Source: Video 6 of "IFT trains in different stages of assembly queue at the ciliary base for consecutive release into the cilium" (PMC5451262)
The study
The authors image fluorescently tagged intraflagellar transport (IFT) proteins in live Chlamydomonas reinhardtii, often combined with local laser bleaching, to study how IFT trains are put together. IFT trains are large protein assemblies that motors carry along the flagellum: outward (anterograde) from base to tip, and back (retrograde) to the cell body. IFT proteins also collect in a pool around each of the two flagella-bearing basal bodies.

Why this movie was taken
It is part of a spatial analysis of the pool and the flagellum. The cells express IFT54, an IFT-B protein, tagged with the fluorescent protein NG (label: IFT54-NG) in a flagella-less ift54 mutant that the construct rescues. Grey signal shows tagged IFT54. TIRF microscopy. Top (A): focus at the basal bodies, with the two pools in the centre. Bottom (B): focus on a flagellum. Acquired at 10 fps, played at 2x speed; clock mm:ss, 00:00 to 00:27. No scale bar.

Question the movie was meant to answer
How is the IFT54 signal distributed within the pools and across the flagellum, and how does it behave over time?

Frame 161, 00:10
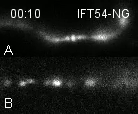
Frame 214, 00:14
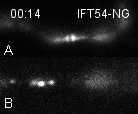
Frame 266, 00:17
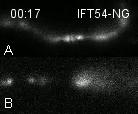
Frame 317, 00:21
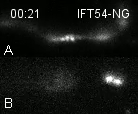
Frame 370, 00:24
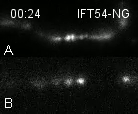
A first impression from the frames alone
IFT54 repeatedly condenses at one fixed place on each flagellum, about one pool-to-pool spacing outside the pool. Seen: separate release events place a compact IFT54 spot at almost the same distance beyond the pool, with a dim gap between them. Between about frames 266 and 271 the spot stays nearly in place while the pool behind it stays dim. The other flagellum shows a third spot at a similar offset on its own side (frames 56, 98 and 317), so the arrangement is roughly mirrored. Inference: trains may stop at a defined structure, such as the distal transition zone, the start of the axonemal tracks or the passage through the cell wall, rather than pausing at random places. The earlier notes called this a staging site, but they did not point out its repeatable distance or the mirror-image match. Slow departure and crossing returns could also enrich signal there.

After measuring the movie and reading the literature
No fixed stop found outside the basal pool
The bright spot that keeps appearing just outside the flagellar base is best explained by passing transport trains first separating from the glare of the pool; the trains may also slow down there on average, but tracking them one by one did not establish this.

The first reader saw IFT54 condense repeatedly at one fixed place outside each pool and suggested that trains stop at a structure there. The spots exist. On the right flagellum they lie at 78.7-81.1 in the frames named, 6-9 pixels beyond the pool, and the pools hardly drift. The offset is 1.2-1.8 pool spacings rather than one, and the left flagellum shows no matching preferred position over the whole movie. So the mirror image rests on selected frames.

A preferred position does not require a stop. Simulated trains leaving a bright pool at constant speed also appear most often at 79-81, because that is where they first separate from the glare of the pool. A stop by every train would have made a sharp spike that is absent. The kymographs show most tracks running through the site. Some evidence goes the other way: the excess at the site is larger than in the constant-speed simulation, and all six right-side stalls of 0.4 s or more, including frames 266-271, lie at 78.9-82.2. The eleven left-side stalls are scattered. Occasional stops on one flagellum are therefore not excluded; regular docking on both is not supported.

I then asked whether trains slow there. On group averages, the signal takes 89-97 ms per pixel nearest the pool and 47-64 farther out, in both flagella and directions, in 18 of 20 blocks of this one cell. Constant-speed simulation stays flat. But the train-by-train test did not confirm it: 51 of 82 trains were slower near the pool, and none of the four groups was significant. The same tracker finds 55 of 131 at constant speed and 110 of 126 with a uniform slow zone. Earlier hand-seeded tracking was also mixed. Other movies give 19/33 (Video 2 IFT54), 30/40 (Video 7 IFT54) and 8/11 (Video 7 KAP outward), with 2 of 12 groups below p=0.05 uncorrected. Perhaps only some, brighter trains slow; perhaps a tilted flagellum makes them seem to. The signal's width argues weakly against tilt. The cause is untested.

The paper's Figure 5D labels such spots as departing trains, and its kymograms show some tracks curving near the pool; no stop or slow zone is described in the passages read. The nearest result I opened is in C. elegans, where kinesin-II pauses and then speeds up gradually across the transition zone. The fixed stop is best filed as a visibility effect. Slowing on return as well as departure remains a weak lead, needing 3D tracking, more cells and a transition-zone marker.

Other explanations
1) Docking at a fixed structure (10-15%). For: all 6 right-side stalls lie at 78.9-82.2, and the excess of maxima there is larger than in the constant-speed simulation. Against: 11 left-side stalls are scattered; no spike at 80; no local speed dip at 80. Short spots are also easiest to detect at 78-82, so the 6/6 is biased. No transition-zone marker, so identity is untestable here.
2) Projection: a flagellum tilted in depth makes constant speed look slower near the base (about 40% as main cause of the lag gradient). For: same trend out and back and on both flagella. Against: width of the moving signal is only 1.42-1.69 px over x=76-96; weak, as the method favours on-axis in-focus signal. A proper test (3D or tilt-matched marker) cannot be run.
3) Pool fluctuations leaking into nearby columns, inflating lags: the simulation included a fluctuating pool and stayed flat, but real pool changes coincide with departures, so not fully excluded (about 15%).
4) Crossing trains: contribute at ~11.5-12 s.
5) Drift, bleaching, repeated frames: not the cause.

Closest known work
PMC11043347 (opened, keyword passages): in C. elegans, kinesin-II pauses ~0.4-0.8 s before entering and velocity rises gradually from ~100 to 350 nm/s across the ~1 um transition zone. Same: slower near the base, gradual. Differs: worm sensory cilium, two kinesins, single molecules, entry direction in the passages read; here whole trains, one alga cell, and a train-by-train test that does not confirm it. What would be left as new is only the slowing of returning as well as outgoing trains in Chlamydomonas, and that is unproven. PMC5662288 (opened, passages): says trains move between base and tip without significant pauses, citing earlier work; this counts against a regular stop. PMC11148470 (opened, passages): Leishmania train speeds; no basal speed profile in those passages. PMC11970479 and PMC6215392: seen in searches only.

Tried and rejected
Claim of a slow zone for trains in general, made in my first version, was narrowed after the train-by-train test. The earlier hand-seeded tracking of 12 right outward trains also went partly against it: medians 100/75/75/75/50 ms/px for 75-78, 78-82, 82-86, 86-90, 90-94, so 78-82 equals 86-90, with only 5/12 slower at 78-82 than at 86-90 (5 ties, 2 faster); 9/12 were slower at 75-78. Raw lags on the left mix directions and were dropped. Pool-to-site correlation (r -0.48 at lag 0, +0.24 at +1 s) is confounded by normalisation-free bleaching trends and returns, so not used. KAP-GFP third static spot in V2/V7 not pursued. Panel B seems zoomed differently (31 ms/px), so not used for scale.

